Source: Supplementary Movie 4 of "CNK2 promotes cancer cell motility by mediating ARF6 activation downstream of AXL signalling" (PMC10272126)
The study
The authors examine the scaffold protein CNK2 in cultured human cancer cells, using knockdown, overexpression and mutant constructs, and test its role in cell movement and related signalling.

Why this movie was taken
It compares U2OS osteosarcoma cells overexpressing different GFP-tagged CNK2 constructs in a wound healing-like assay. Cells were grown to a confluent monolayer in a two-well culture insert, and the insert was removed to leave a cell-free gap. Four panels side by side, labelled left to right: no infection (control); GFP-CNK2A (wild-type long isoform); GFP-CNK2A W591A (one tryptophan changed to alanine in the PH domain, a phosphoinositide-binding domain); GFP-CNK2B (splice variant without the C-terminal region of CNK2A). Images are phase contrast with a 10x objective; no fluorescence is shown, so GFP is not visible. According to the methods, images were taken every 5 min. The printed clock is hr:min and runs from 00:00 to 15:55. No scale bar is visible in the frames.

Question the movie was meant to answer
How do the cells at the two edges of the gap behave over time, and does this differ between the four conditions?

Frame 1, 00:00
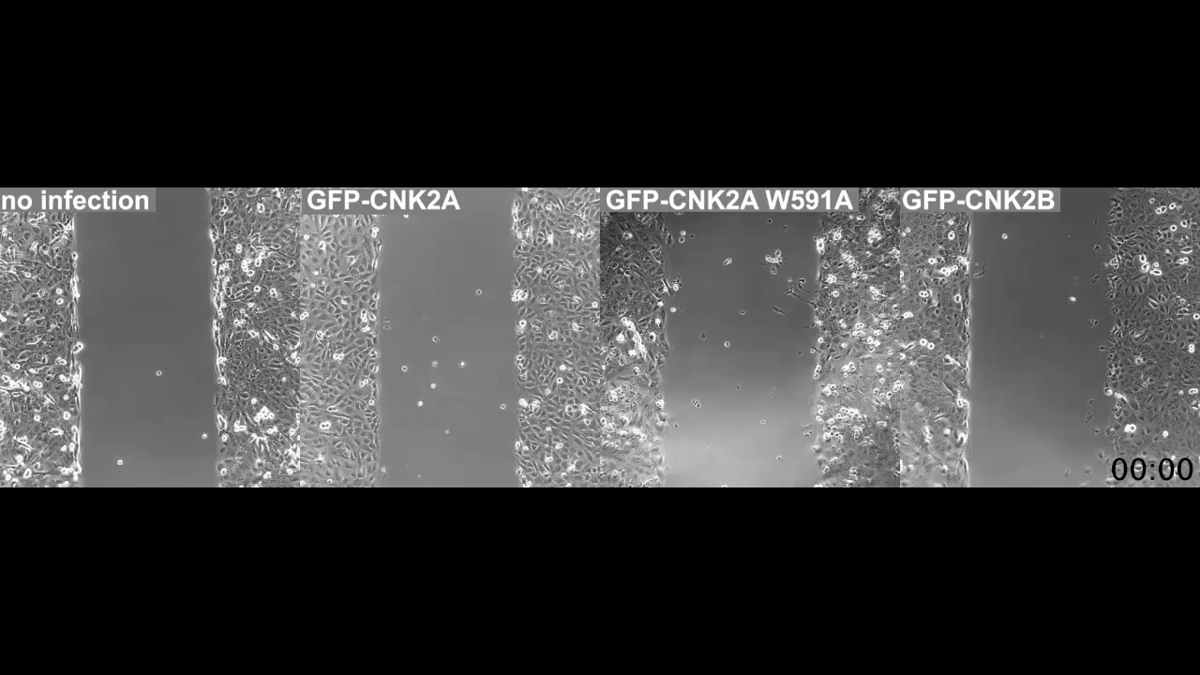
U2OS osteosarcoma cells are mesenchymal-like, so each cell can crawl by itself even from within a crowded sheet. Once neighbours on one side are gone, such cells typically extend actin-driven lamellipodia into the free space, build new integrin adhesions there, and pull the body forward by myosin contraction, while contact with cells behind discourages backward movement. CNK2 is a membrane-associated scaffold with no catalytic activity of its own. In other cells it binds Raf, Rac regulators such as ARHGAP39, and the Arf activator cytohesin-2, and the short CNK2B isoform lacks the C-terminal PDZ-binding motif of CNK2A (PMC8774548); such partners could tune protrusion. The constructs ask whether extra CNK2A changes this movement, and whether that needs an intact PH domain (W591A) or the C-terminal region missing from CNK2B.

For now, migration has barely begun: in all four conditions two dense sheets face an almost empty gap, with mostly straight fronts where the insert wall held them. Many edge cells lie along that border, without obvious broad protrusions into the gap. Rounded, phase-bright cells, either mitotic or loosely attached and dying, are plentiful in the control and W591A cultures and clearly sparsest in CNK2A, so the sheets do not start out identical. W591A also has a slightly wider gap than control and CNK2B, and stray cells ahead of its edges. Front advance will therefore be a fairer comparison than closure alone.

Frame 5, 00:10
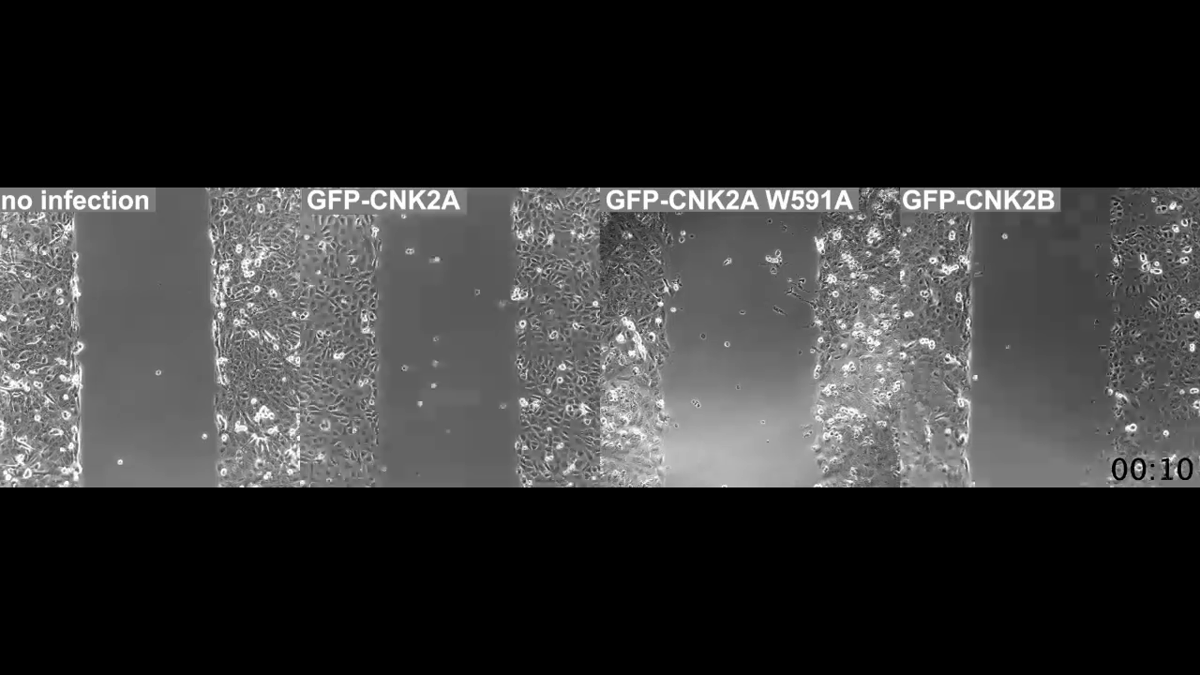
None of the four cultures has measurably advanced its front after ten minutes, and the edge cells still lie along the border without broad protrusions into the gap. This is expected: U2OS cells typically crawl a few tens of micrometres per hour at most, so this interval allows less than about one cell length of travel. The edge cells are probably still spreading and turning their Rac- and actin-driven protrusion toward the free side, changes too fine to resolve here. Any effect of CNK2A on movement is therefore not yet visible.

The only clear movement is passive. In the CNK2A gap, a bright rounded body is gone by 00:05 while others appear elsewhere, and small bodies in the CNK2B gap also shift or vanish. Jumps this large without a spread cell body suggest loose cells or debris carried by the medium, while most other rounded bodies stay put. The smooth patches in the CNK2A and CNK2B sheets are probably compression, not cell loss.

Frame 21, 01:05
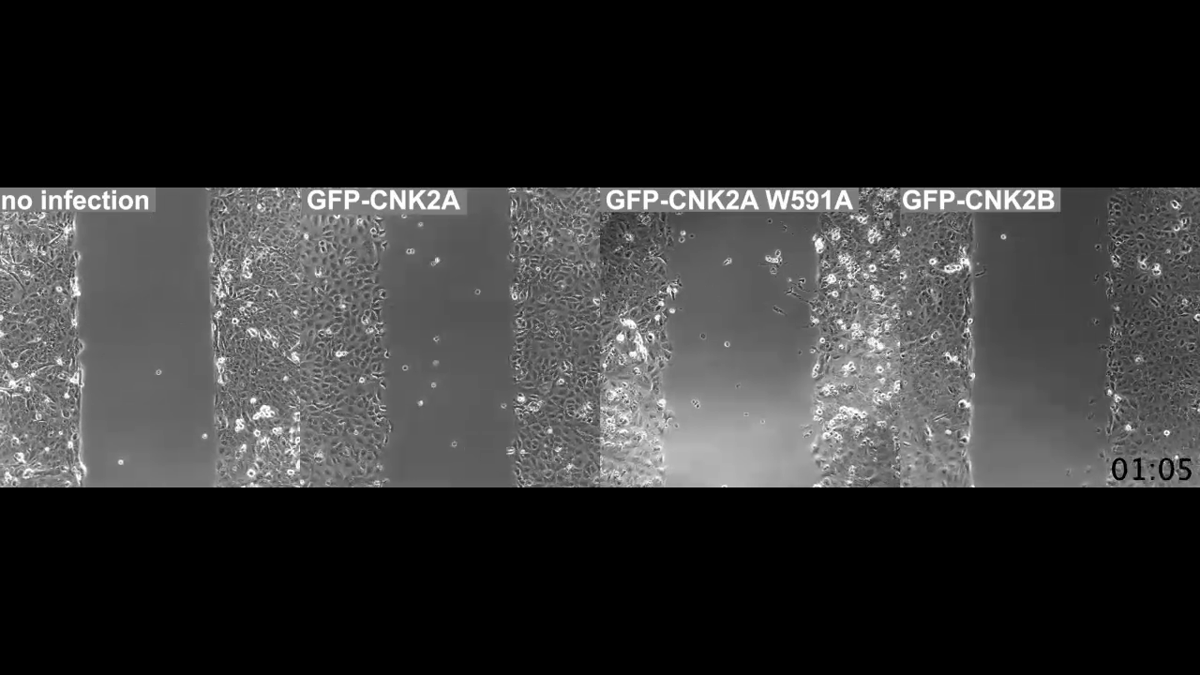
Many rounded cells in the CNK2A and CNK2B sheets are re-attaching and flattening over this hour, so part of the rounded population is alive rather than dying. In the CNK2B sheet on the W591A side, paired bright cells gradually lose their halo and spread in place between about 00:20 and 00:50, and a nearby cluster of three flattens into elongated cells. Pairs that spread at this pace are probably daughters leaving mitosis, when integrin adhesions rebuild and cortical tension falls, although late attachment after the insert was removed could look the same. Many rounded cells in the W591A culture stay bright and round, so more of them may be damaged or poorly attached, whether from the mutant or from culture handling.

At the fronts, the CNK2A cells are the first to move. Their borders loosen and, mostly after about 00:25, advance by roughly a third of a cell length each, so their gap has lost about 8% of its width. Control edge cells only bulge slightly, and the control, W591A and CNK2B gaps narrow by 1 to 3%. The CNK2A shift is small but affects both fronts, so extra CNK2A may shorten the lag before edge cells start crawling.

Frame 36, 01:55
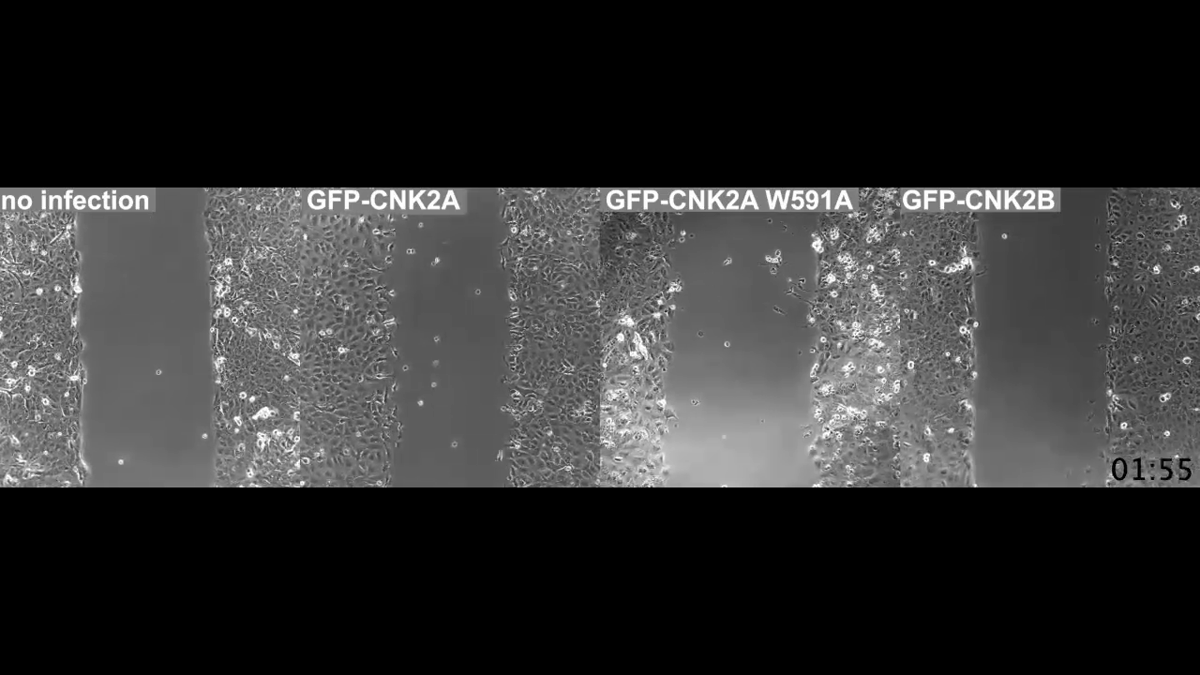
The CNK2A cells now show clear directed migration: both of their fronts move into the gap by roughly half to one cell length, while the control, W591A and CNK2B fronts shift much less. Their gap has lost about a fifth of its starting width, against 3 to 5% in the other three, and in this interval each CNK2A front advances more than five times as fast as the others. CNK2A edge cells keep their attachments but loosen from one another, and several stretch or move forward ahead of their neighbours, leaving a ragged border. The control borders remain smoother and more continuous, with only small bulges. This resembles individual mesenchymal crawling behind actin protrusions more than a sheet pushed out by crowding, though lamellipodia are not resolved here.

Extra CNK2A may therefore speed up protrusion or adhesion turnover, and the weak W591A and CNK2B responses hint that both phosphoinositide binding and the C-terminal region matter. The cause is still tentative: each condition is one field, the CNK2A sheet already held fewer rounded cells, and the W591A culture still holds many, some possibly unhealthy.

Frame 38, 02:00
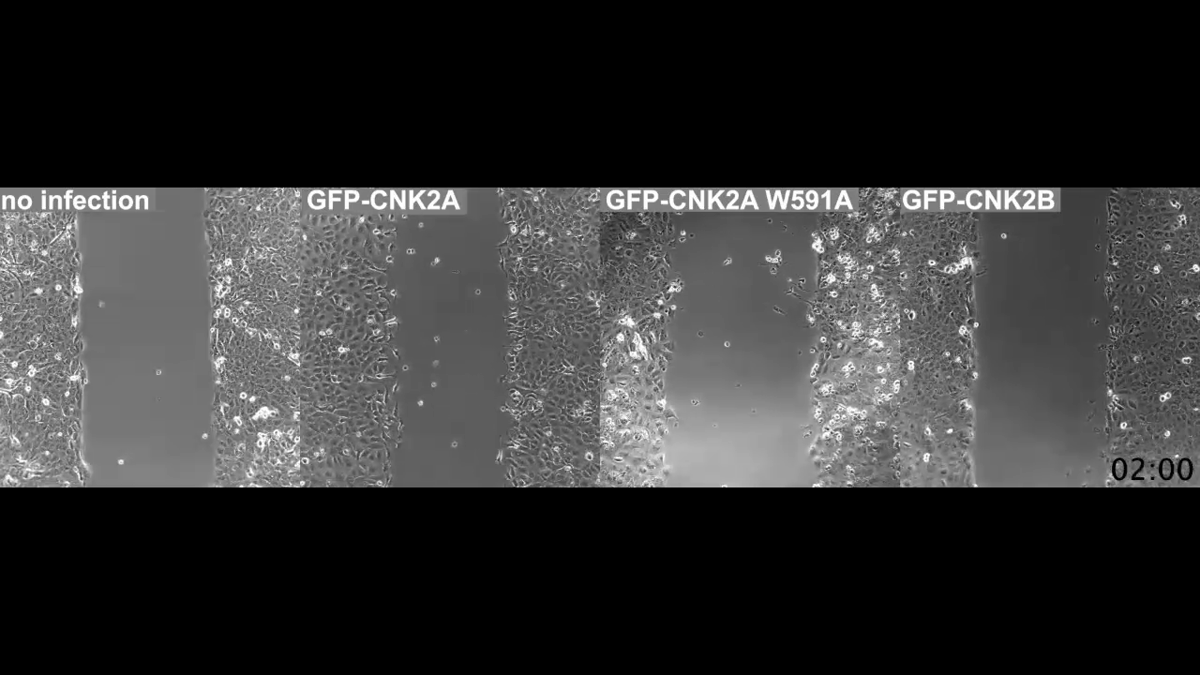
The CNK2A cells keep creeping inward even over these five minutes, narrowing their gap by about 3%, or roughly a tenth of a cell length per front, while the control, W591A and CNK2B fronts hold their positions. By eye all four look still, and the CNK2A borders remain ragged and loosened. That fits slow mesenchymal crawling: edge cells are probably cycling through actin protrusion, new adhesion and rear release, each cycle moving the body only slightly. For the slower cultures, one imaging interval is too short to tell crawling from standing still.

The one distinct change is a small, blurred body that appears in the control gap, a few cell widths ahead of the front. It arrives abruptly, without a trail or spread cell body linking it to the sheet, so it is most likely a loose cell or debris drifting in the medium rather than a cell that migrated out.

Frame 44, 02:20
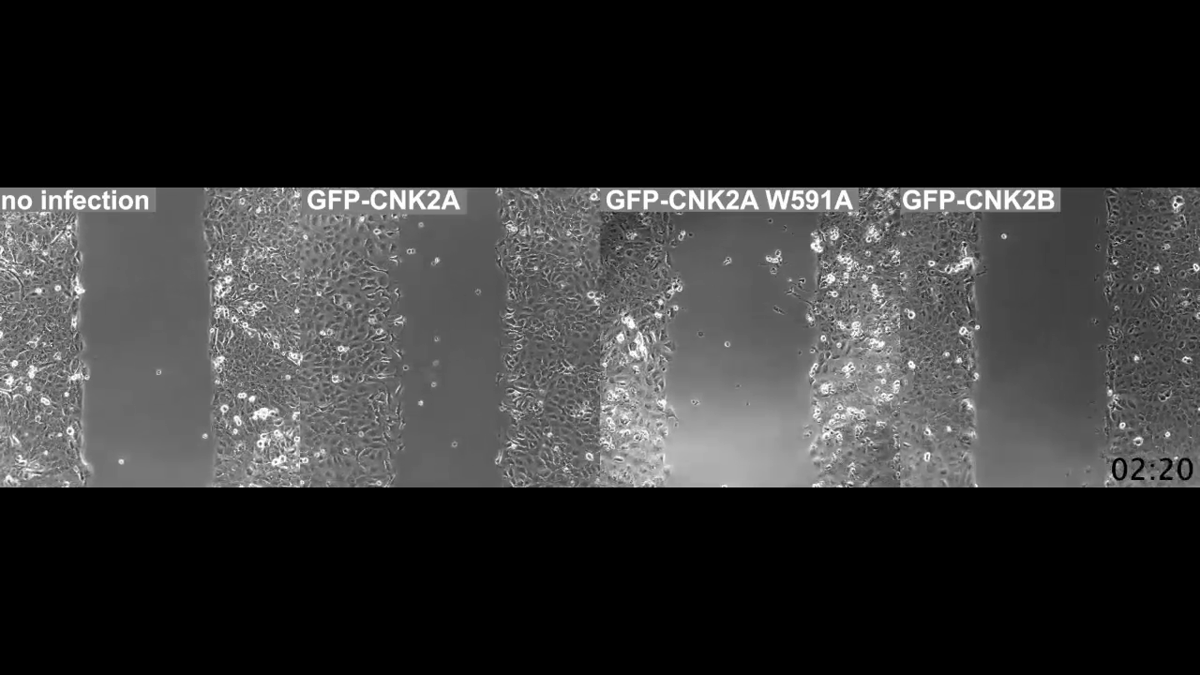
The CNK2A cells extend their lead during these 20 minutes: both fronts move in by about a fifth of a cell length, taking the gap from about 23% to 28% closed, while the control gap narrows by little more than 1% and the W591A and CNK2B gaps by less. A speed of more than half a cell length per hour at each front means the CNK2A cells are already crawling steadily, not waiting in a start-up phase. Control edge cells keep the same shallow bulges and largely the same neighbours; their protrusions are probably extending and retracting, or waiting for new adhesions to mature, without yet carrying the cell bodies far. The W591A and CNK2B borders look much the same, though 20 minutes is a short test of such slow fronts.

The small body in the control gap is gone by 02:05, and another faint, blurred one appears elsewhere at 02:10 and is gone by 02:15. This supports the earlier reading of unattached material drifting in the medium. By contrast, a small round body lower in the same gap stays put throughout, so it is probably resting on or weakly attached to the substrate, with no sign of spreading or crawling.

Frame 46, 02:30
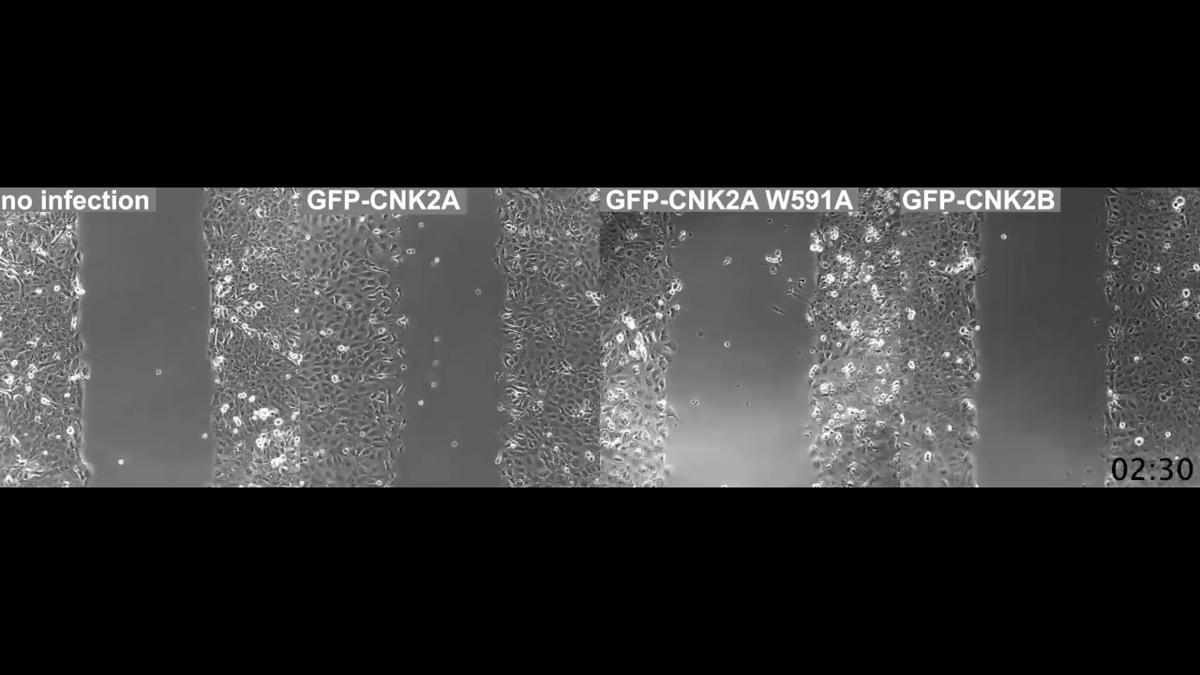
The CNK2A cells continue their slow, steady advance, with their gap now about 29% closed; in these ten minutes each front gains too little to see by eye, and the other three gaps change by about 1% or less. In the CNK2B culture, the edge cells on the far side of the gap from W591A keep their positions, outlines and neighbours. The brief brightening of their gap at 02:25 is a change in illumination, not cell spreading.

Several small, dark bodies lie just ahead of that CNK2B front and hold the same places throughout. Unlike the drifting material in the control gap, they are therefore probably attached to the substrate, either as small, poorly spread cells or as remnants left when the insert was lifted. None visibly extends or crawls, so they should not be counted as cells leading the migration. Adhesion alone does not produce travel: a cell must also polarise its protrusion and release its rear, and neither step is resolved here.

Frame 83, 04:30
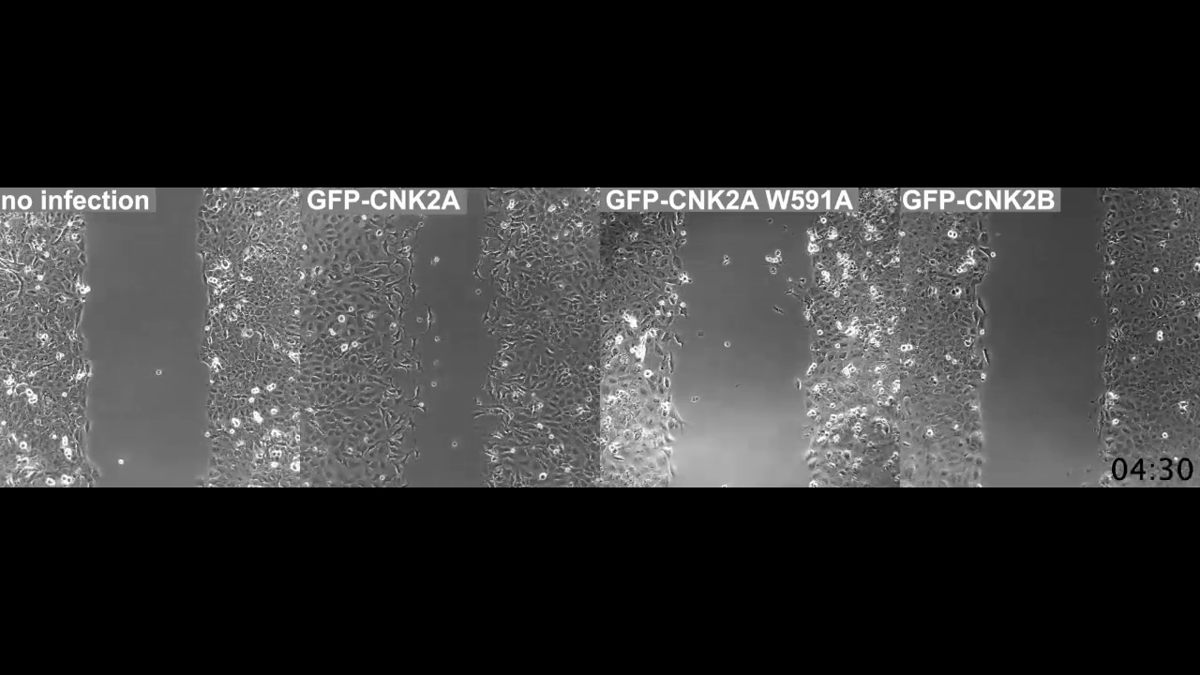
The CNK2A cells now clearly migrate faster than the others: both of their fronts advance by about one more cell length, narrowing the gap by roughly a third since 02:30. Control, W591A and CNK2B fronts creep forward by much less, so the lead seen at 01:55 was real. CNK2A edge cells stretch into the gap unevenly while cells behind follow, leaving a ragged but still mostly connected border. Repeated protrusion and adhesion turnover, probably enhanced by CNK2A signalling at the membrane, would give this steady advance. The weak W591A and CNK2B responses strengthen the case that the PH domain and C-terminal region matter, if expression levels are comparable.

Deep in the CNK2A sheet, one cell rounds up by 03:05, appears as a pair by 03:30 and flattens by 03:50: a completed mitosis. The CNK2A cells therefore still divide and re-spread, but a division this far back cannot itself explain the rapid front advance.

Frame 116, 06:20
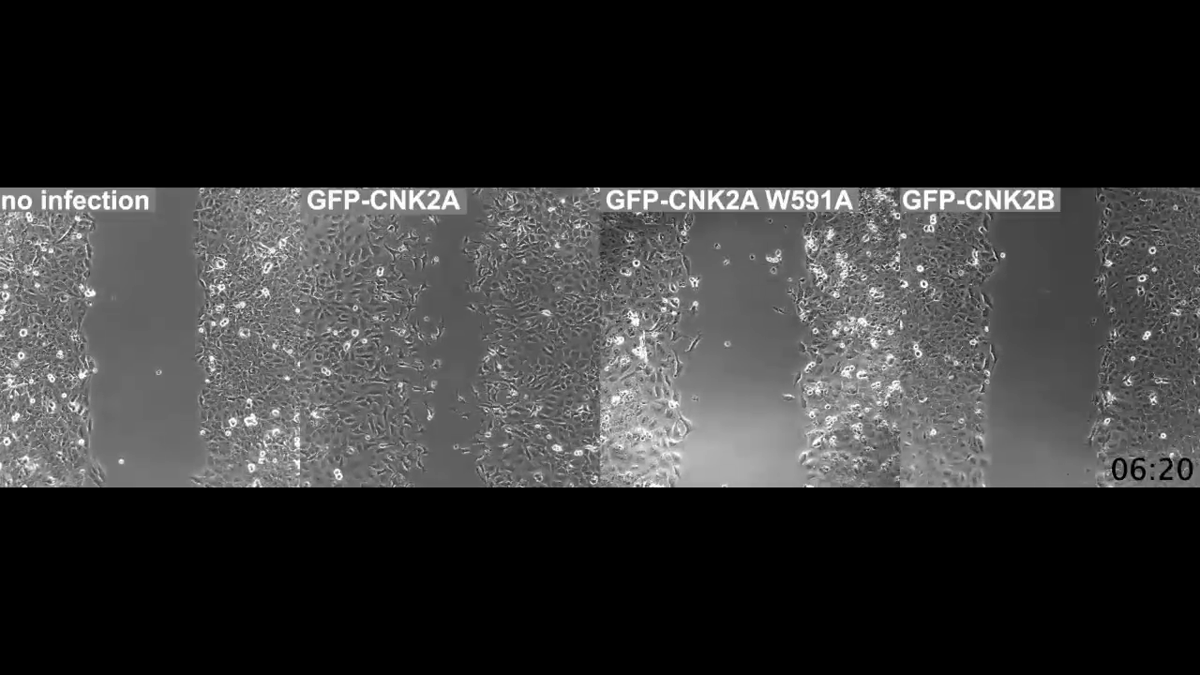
The W591A cells can clearly polarise and crawl, so their slow front does not reflect a loss of basic motility. One edge cell gradually pulls about a cell length ahead of its sheet, mostly after 05:05. By 06:05 it has a branched shape with a thin process back toward a neighbour, and by 06:20 it has re-stretched along a new axis. This suggests repeated protrusion with incomplete rear release. From the opposite front, another cell edges into the gap and elongates. A lower edge cell instead withdraws its pointed extensions with little net gain, so protrusion there is not consolidated. The round bodies in the gap stay put and are not migrating.

CNK2A cells remain furthest advanced, with ragged, loosened fronts and a few cells ahead of them, but they gain less ground than in the previous two hours. Control, W591A and CNK2B fronts creep in by roughly half a cell length or less. Extra CNK2A therefore probably raises the frequency or persistence of crawling, rather than switching it on.

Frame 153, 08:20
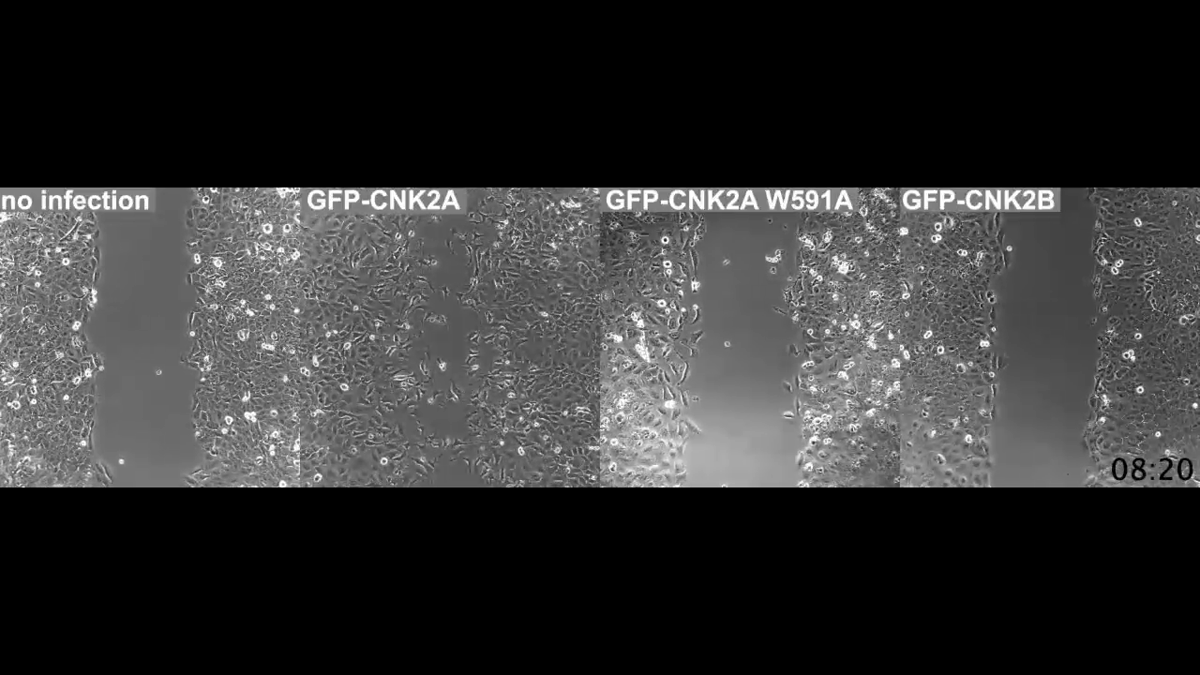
The CNK2A cells are close to bridging their gap: its remaining lane narrows and becomes broken as cells from both fronts crawl in, and by 08:20 about nine tenths of the starting gap is closed and several leading cells lie scattered across its lower half. They advance as loosely connected individuals, with open spaces among them. Most elongated cells in the rows just behind the front point toward the gap, as they have since at least 02:30, although some small parallel groups and end-to-end chains lie along it. What is new is bare substrate opening between the rows, over roughly a tenth of the zone behind the front by 08:20. The sheet is therefore spreading out and thinning, probably because leaders leave faster than followers and divisions refill the space behind them.

Division continues in this sheet: one round cell becomes a pair by 06:40 and flattens by about 07:00, and two other pairs flatten by 06:40. These few divisions add cells but hardly explain the thinning, directed advance.

Control, W591A and CNK2B fronts gain only about half a cell length or less, so the PH-domain mutant and CNK2B still behave much like uninfected cells, with expression levels untested here.

